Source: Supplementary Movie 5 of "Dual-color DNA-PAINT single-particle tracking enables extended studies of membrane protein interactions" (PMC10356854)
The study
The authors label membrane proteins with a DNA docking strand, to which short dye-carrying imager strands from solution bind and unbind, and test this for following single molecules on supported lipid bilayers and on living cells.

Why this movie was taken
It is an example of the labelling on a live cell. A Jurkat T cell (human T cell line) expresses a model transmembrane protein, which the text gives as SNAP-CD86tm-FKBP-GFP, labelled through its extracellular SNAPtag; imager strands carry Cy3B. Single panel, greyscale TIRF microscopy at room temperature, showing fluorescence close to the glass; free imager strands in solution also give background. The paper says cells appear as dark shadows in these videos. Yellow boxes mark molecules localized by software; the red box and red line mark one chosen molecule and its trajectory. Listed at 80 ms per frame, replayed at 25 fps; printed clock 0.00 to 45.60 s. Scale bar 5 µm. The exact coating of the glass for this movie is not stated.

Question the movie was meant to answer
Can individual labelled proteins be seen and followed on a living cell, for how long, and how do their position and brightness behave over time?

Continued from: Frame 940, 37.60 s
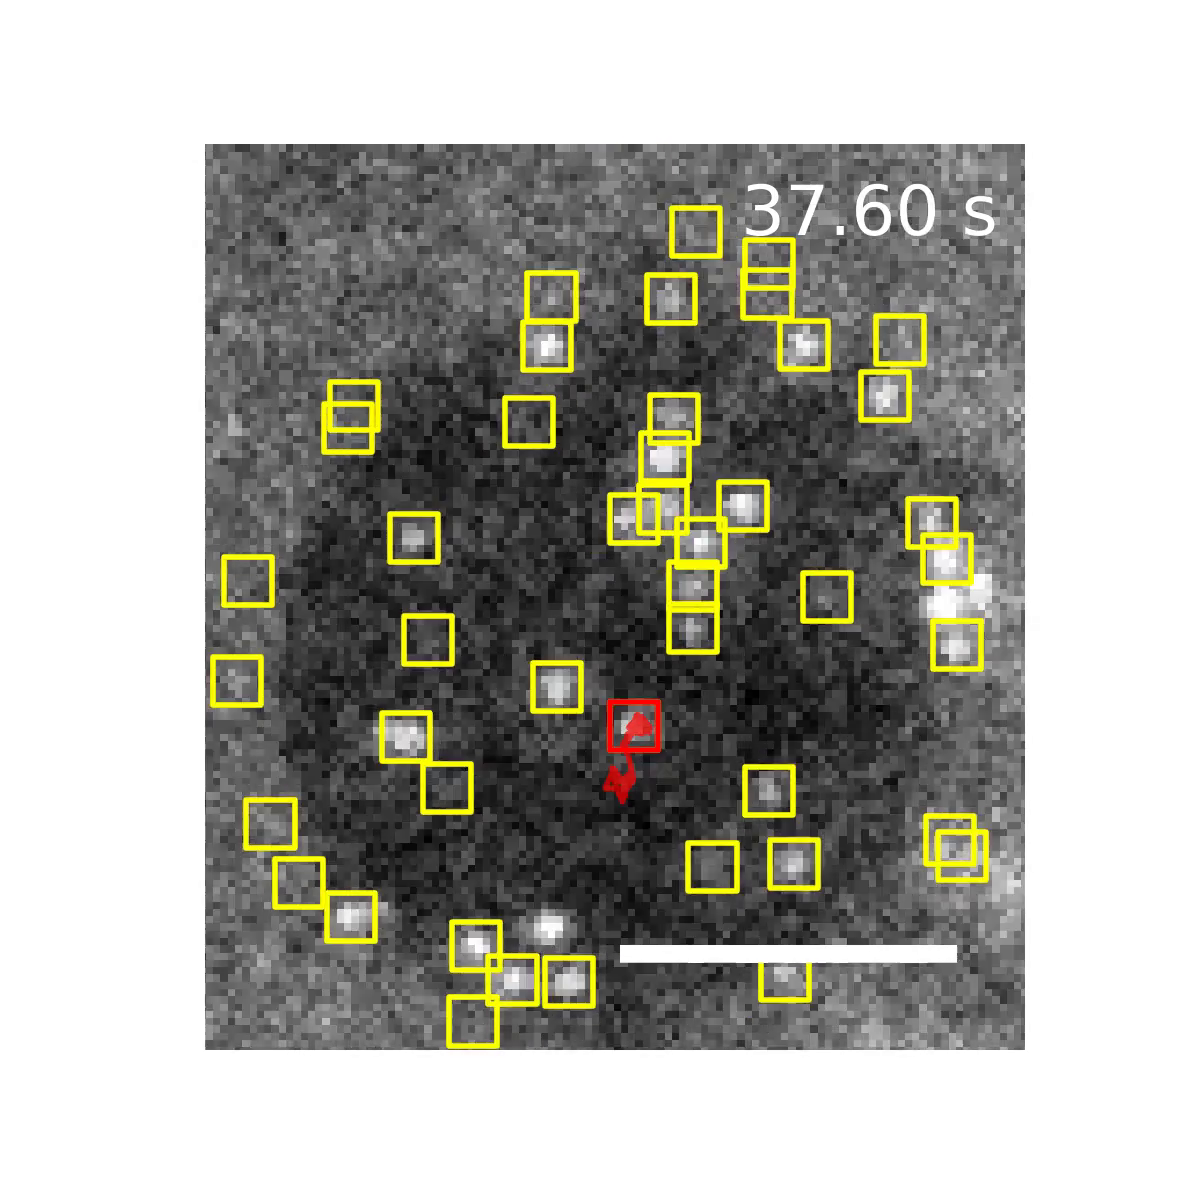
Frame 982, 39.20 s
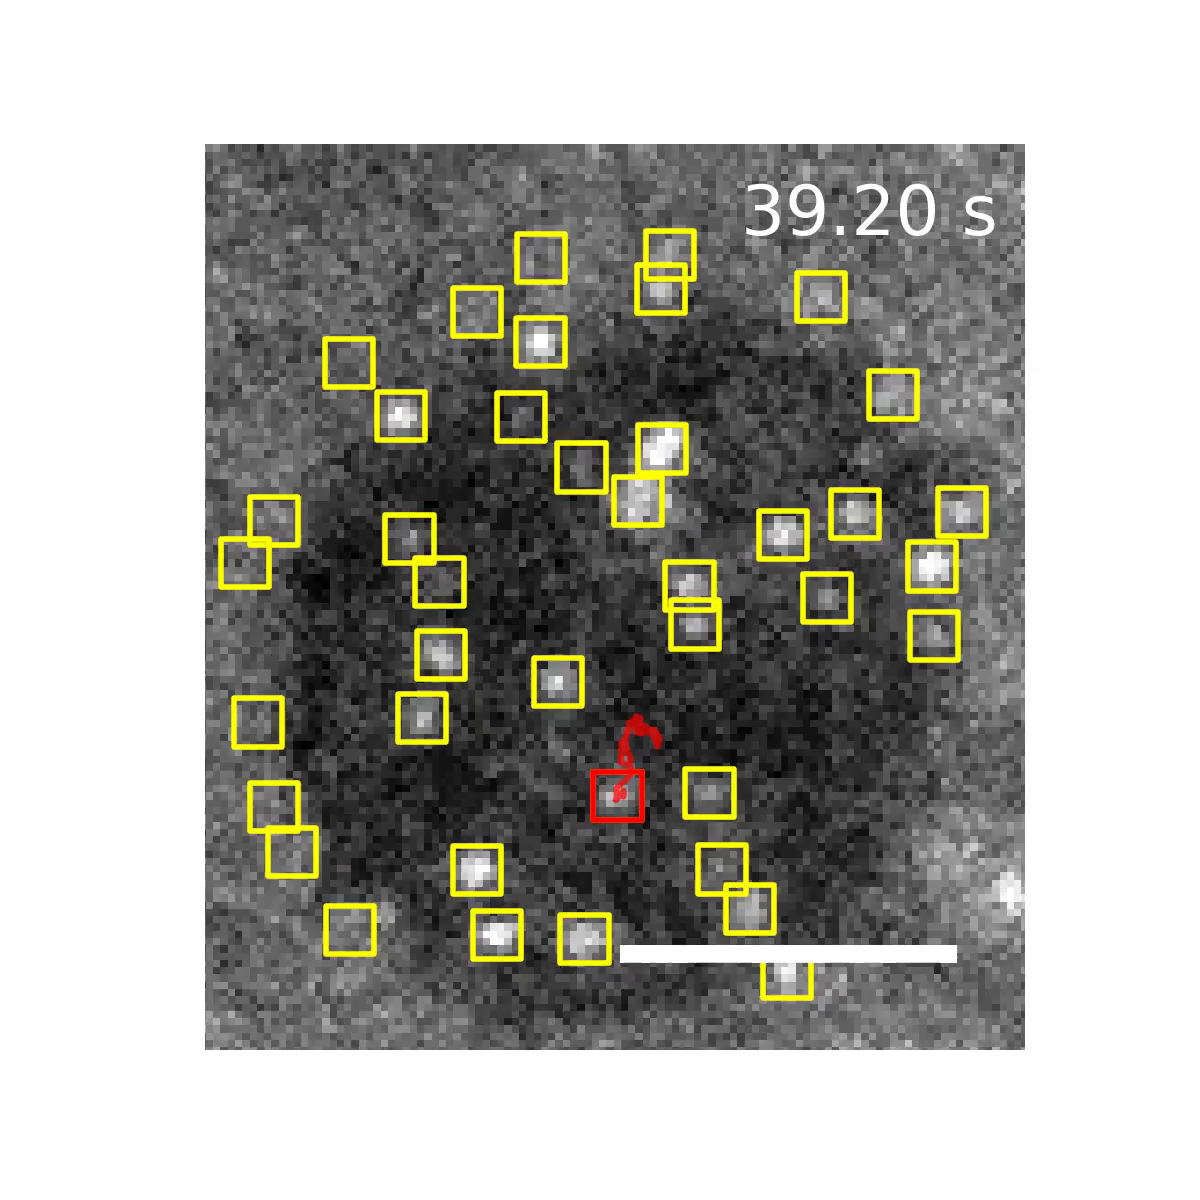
The selected protein returns to the first patch of membrane it occupied. It stays within about 0.4 µm in its second patch until 38.08 s, moves about 0.7 µm by 38.40 s, hesitates, moves 0.65 µm by 38.96 s and stops again, now only about 0.3 µm from its position before the earlier breakout. Such alternating rests and moves would fit hopping through an actin meshwork, and the return hints that local structure outlasts the visit. However, the average, roughly 0.13 µm²/s, resembles earlier values, and a random walk often retraces its path. No other detected spot comes near, so a swap is unlikely.

The crowd at the right margin resolves into three spots about 1 µm apart by 39.20 s, again favouring chance overlap over stable clustering. At the left, the merged pair separates to about 1.2 µm by 38.72 s. Upper right of centre, two proteins merge brightly at 38.40 s and are over 1 µm apart 0.3 s later. Neither pair stays bound. The dim central spots remain fixed, so the cell has not shifted.

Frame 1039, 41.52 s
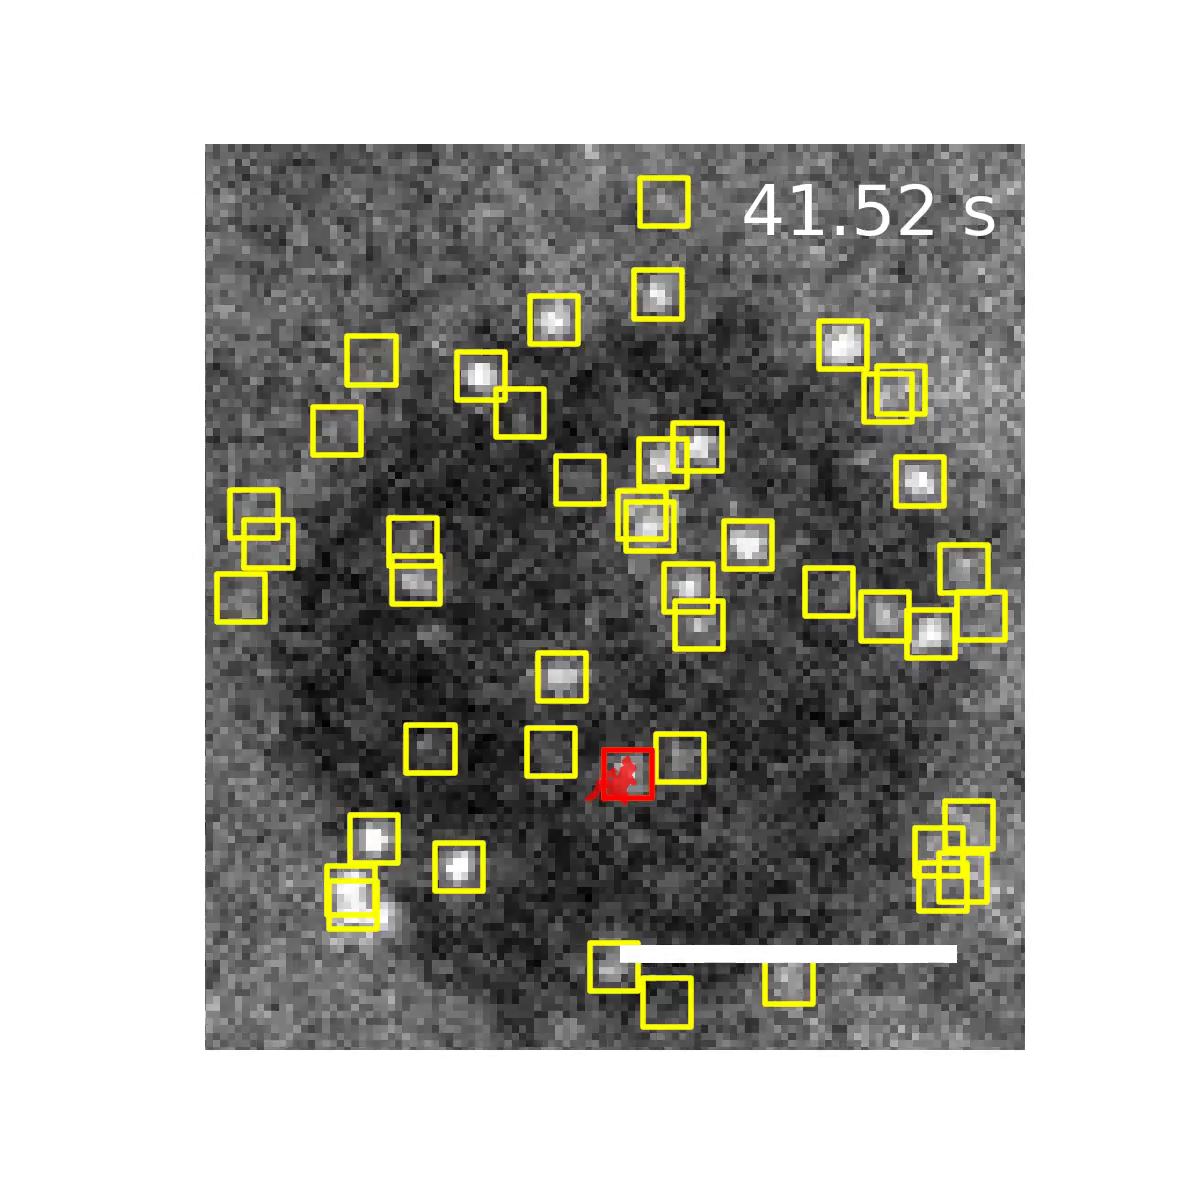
The selected protein now stays in its first patch of membrane for the whole 2.3 s, its longest such stay so far. It still jiggles, shifting 0.1-0.5 µm between sampled moments, but its track knots into a patch about 0.7 µm across and ends less than 0.4 µm from its start. Free diffusion at its recent 0.13 µm²/s would typically carry it about 1.1 µm, so temporary confinement gains support: its apparent mobility is about 0.1 µm²/s over 0.1 s but under 0.04 over 0.6 s. A cortical actin corral fits, though loose binding to a slow structure could look similar. One neighbour closes from about 1.4 to 1 µm, so identity may soon be less certain.

Upper right of centre, a bright elongated signal resolves into four spots by 41.12 s, again overlapping dyes. Among them, the lingering central pair is about 0.5 µm apart at 41.20 s and overlaps again at 41.52 s, so its members still come and go beside each other without a lasting union. Just below, two long-standing fixed spots stay about 0.5-0.6 µm apart.

At the lower left margin, an intense signal appears between 41.12 and 41.52 s, probably from several dyes together through convergence, fresh binding or a passing imager aggregate; clustering is not shown.

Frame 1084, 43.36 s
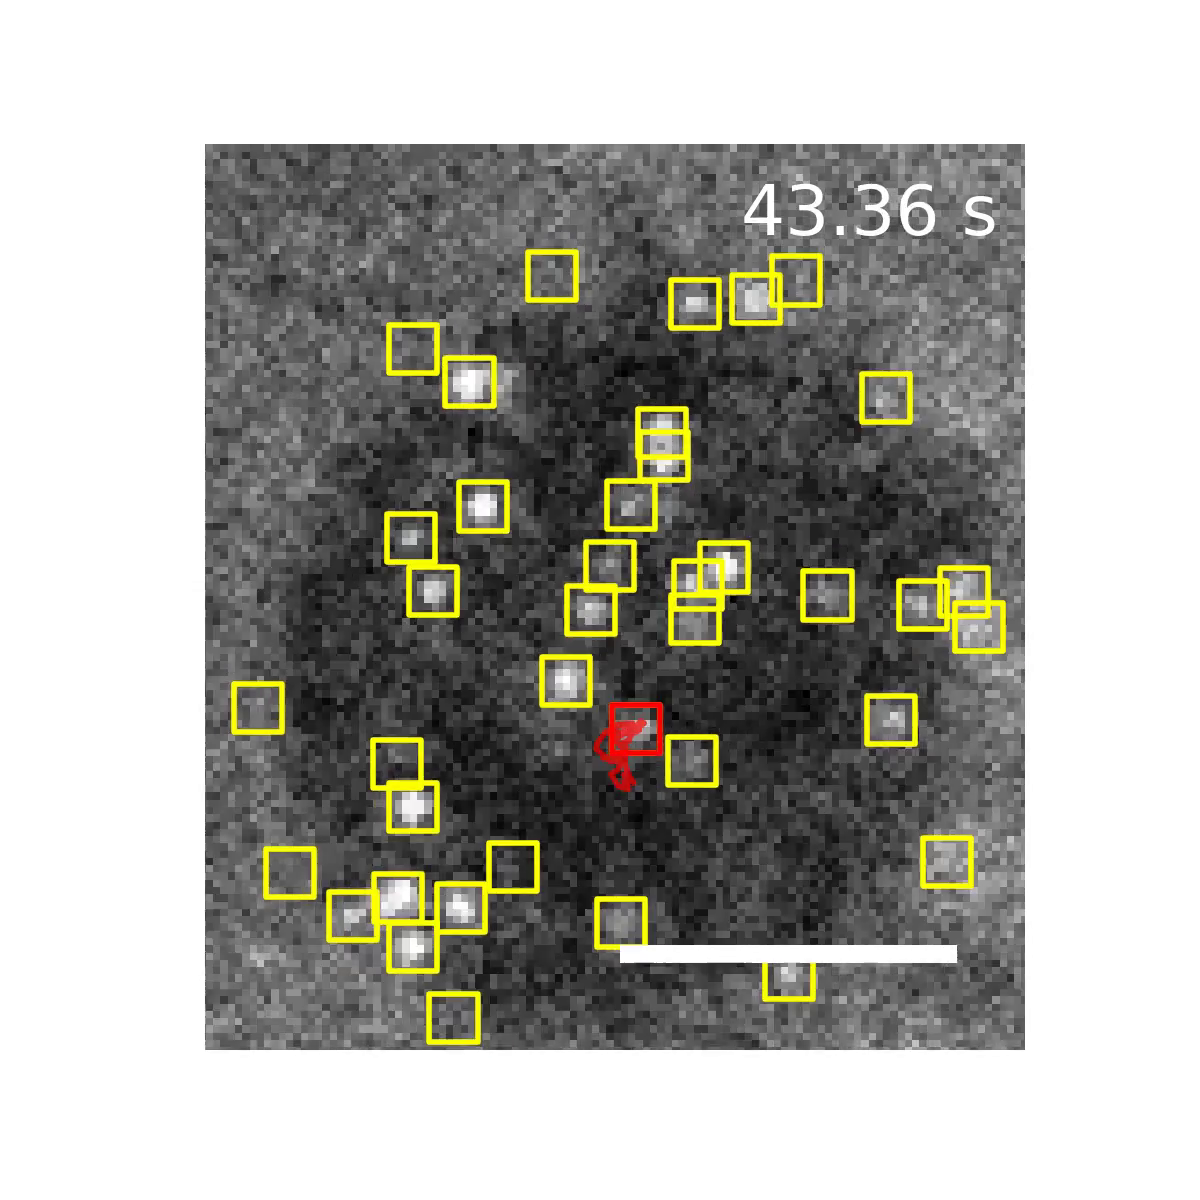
The selected protein ends its long stay in the first patch and drifts toward the centre of the contact. It darts about 0.4 µm away and back by 41.76 s, moves about 0.5 µm by 42.08 s, and then wanders within a patch under 1 µm across, ending 0.7 µm from where it began. Its track forms a second knot beside the first, so the confinement was temporary. It looks mobile over 0.1 s, at about 0.2 µm²/s, but only about 0.07 µm²/s over 0.6 s. That flattening is what an actin corral, or a neighbouring one entered after escape, should produce, although the sample is short. The neighbour I flagged stays at least 0.7 µm away, so a label swap is unlikely.

Another bright protein apparently travels about 1.9 µm inward from the upper left between 41.84 and 43.36 s, at roughly 0.2 µm²/s or more, so it covers ground that the selected protein does not.

The intense lower-left signal brightens again at 42.08 s, then gives way to separate spots, favouring transient overlap, although an imager aggregate could also have left. Two bright proteins just above it come within about 0.4 µm, then part beyond 1 µm, showing no stable pairing.

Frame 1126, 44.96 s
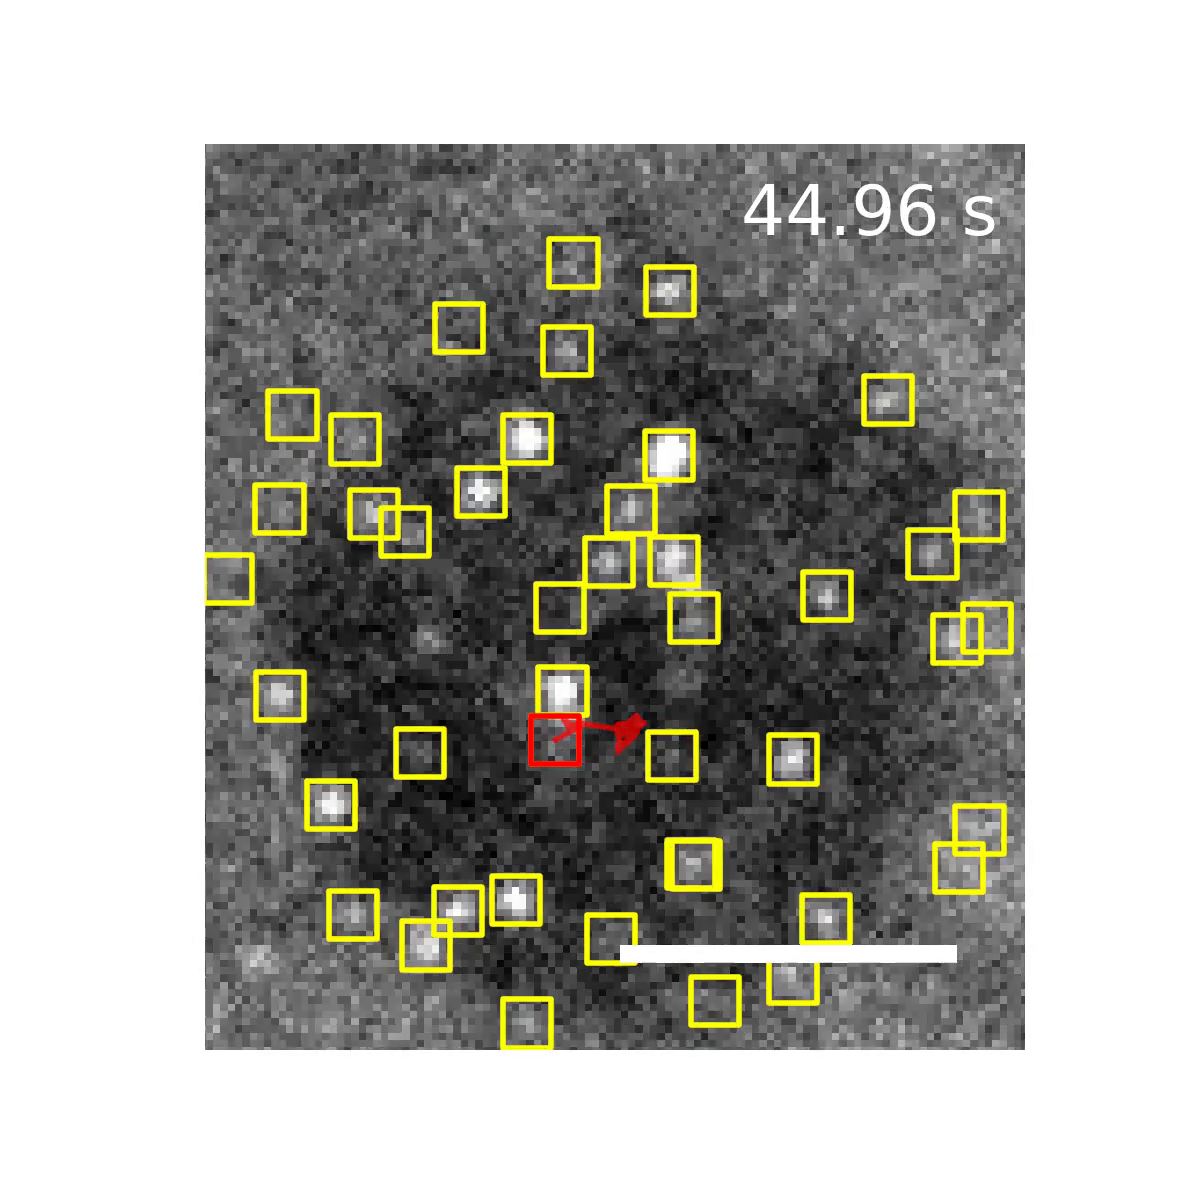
The selected protein stays in a small patch, then breaks out again across the contact. It keeps within about 0.3 µm to 44.16 s, then moves about 1.1 µm by 44.48 s through successive steps of up to 0.54 µm. No spot lay at its destination beforehand and none is left behind, so this looks like real movement rather than a label jump. A slow phase, a fast crossing and another slow phase fit escape from an actin corral, although chance remains possible.

It stops within about 0.6 µm of a bright, nearly stationary molecule. From 44.80 to 44.96 s the tracked position holds only about a third of its previous light, while the bright molecule brightens and stretches toward it. The protein has probably overlapped its neighbour, leaving the label near the faint original fixed site, so its identity is uncertain at the end of this interval.

Above the centre, two proteins part to about 1 µm, merge at 44.48 s, separate, and give one intense spot at 44.96 s. Such repeat meetings suggest shared confinement or chance rather than a stable dimer. To their left, two proteins approach within 0.5 µm and part, while a bright one at the upper left margin apparently enters the contact by 1.2 µm. Several dim central spots remain fixed, so these movements occur within the membrane.

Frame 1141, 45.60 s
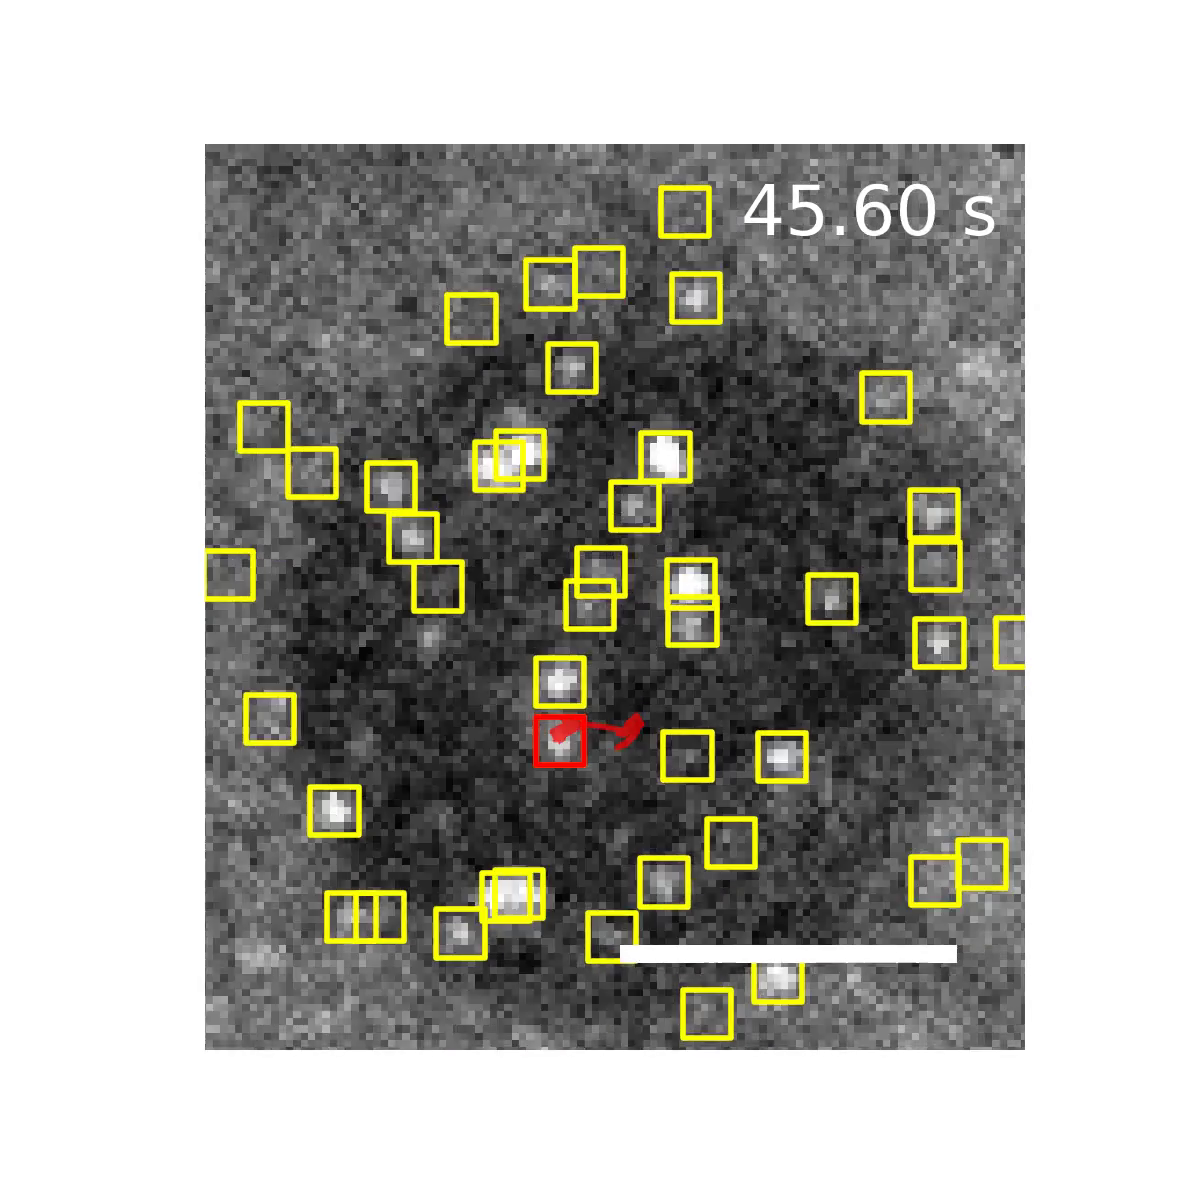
The selected protein separates from its bright neighbour, so their overlap was brief. By 45.04 s a clear spot is tracked again, and the neighbour falls back to the brightness it had before. Two superimposed molecules explain that rise and fall without any dye being lost, and the parting gives no sign of capture. The pair may have exchanged labels, but the spots that emerge keep roughly their earlier brightness and places, so this is not the simplest reading.

The protein then jiggles within about 0.4 µm, comes within about 0.6 µm of the neighbour again by 45.20-45.44 s, and ends nearly 0.9 µm from it, another slow phase after its fast crossing. It finishes about 0.2 µm from the original fixed site, which held only a very faint spot beforehand, so the much brighter spot there now is mainly the visiting protein.

Two nearby pairs, upper left of centre and at the lower left, close from roughly 1 µm to overlap. The recording ends too soon to say whether they would separate, as most earlier pairs did.

The label has therefore probably followed one protein from about 29 s to 44.7 s, nearly 16 s, compared with 13 s for the first molecule. Its alternating rests and moves fit temporary actin corrals, but one trajectory cannot establish their cause.

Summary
The Jurkat cell displays a CD86-anchored protein whose extracellular docking strand binds Cy3B imagers from solution. The imagers reach the close contact, seen as a shadow about 10 µm across that holds its outline throughout. The first chosen protein wandered at roughly 0.1-0.15 µm²/s and dimmed lastingly at about 6-7.5 s. At 13.36-13.76 s it overlapped a fixed spot, and the label probably swapped. From 15 to 29 s the label followed the fixed site, then slower molecules, with further ambiguous meetings. From about 29 s it probably followed one protein, which alternated pauses and moves, including two linked patches at 37.60 s and a long stay until 41.52 s. It crossed about 1.1 µm at 44.16-44.48 s, briefly overlapped a bright neighbour at 44.80-44.96 s, and separated again. Most meeting pairs separated, so no stable dimer was shown.

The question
The movie answers this partly. Individual labelled proteins can be followed under a living cell for about 13 s (0.00-13.4 s) and probably nearly 16 s (about 29-44.7 s). Crossings ended both tracks, so neither is a binding time. Nor does a long track mean one imager: in the original version of this labelling, a docking strand carries several imagers that exchange continuously [PMC8295357]. Brightness here behaves in keeping with that. The first protein fell by roughly a quarter to a third and stayed lit, and fixed spots dimmed in steps, went dark and lit again in the same place (31.4-32.5 s at the original site). Unbinding and bleaching still cannot be told apart, and height above the glass also changes brightness. Positions change like a random walk at about 0.15 µm²/s over 0.1-0.2 s, with pauses; the faint molecule tracked at 19-22 s was slower, about 0.05.

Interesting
Temporary confinement: from 29.8 to 44.2 s the selected protein spread less over 0.6 s (0.21 µm²) than free diffusion at its short-step rate predicts (0.37 µm²; none of 600 simulated walks were as low), and over longer times moved at about 0.09 µm²/s. The first molecule showed the same trend more weakly. Fast local motion with slower long-range motion is what hopping between cortical actin corrals would give; weak binding could too. Confidence is moderate for hindrance and low for its cause. Repeat with many tracks, with and without latrunculin.

Persistent fixed sites: spots recur at the same central and marginal positions for most of the recording, among mobile neighbours. None was found more than 1 µm outside the cell's edge, though the brighter background there makes faint ones harder to detect. In sampled frames of the paper's two-colour movie of similar cells, some shadows hold almost no spots beside others that hold many. Both observations favour protein held at this cell's contact over imager stuck to bare glass, without excluding glass beneath the cell. Test cells without SNAP or docking strand, noncomplementary imagers, and overlap with GFP.

Sustained signal: software boxes number 27 in the first frame but average about 36 over the first 5 s and 41 over the last 5 s, so visible spots are not depleted. Imagers rebinding and protein entering the contact could both replenish them, though some boxes are very faint. Confidence is moderate. Wash out imagers, or vary their concentration, and measure how fast spots disappear.

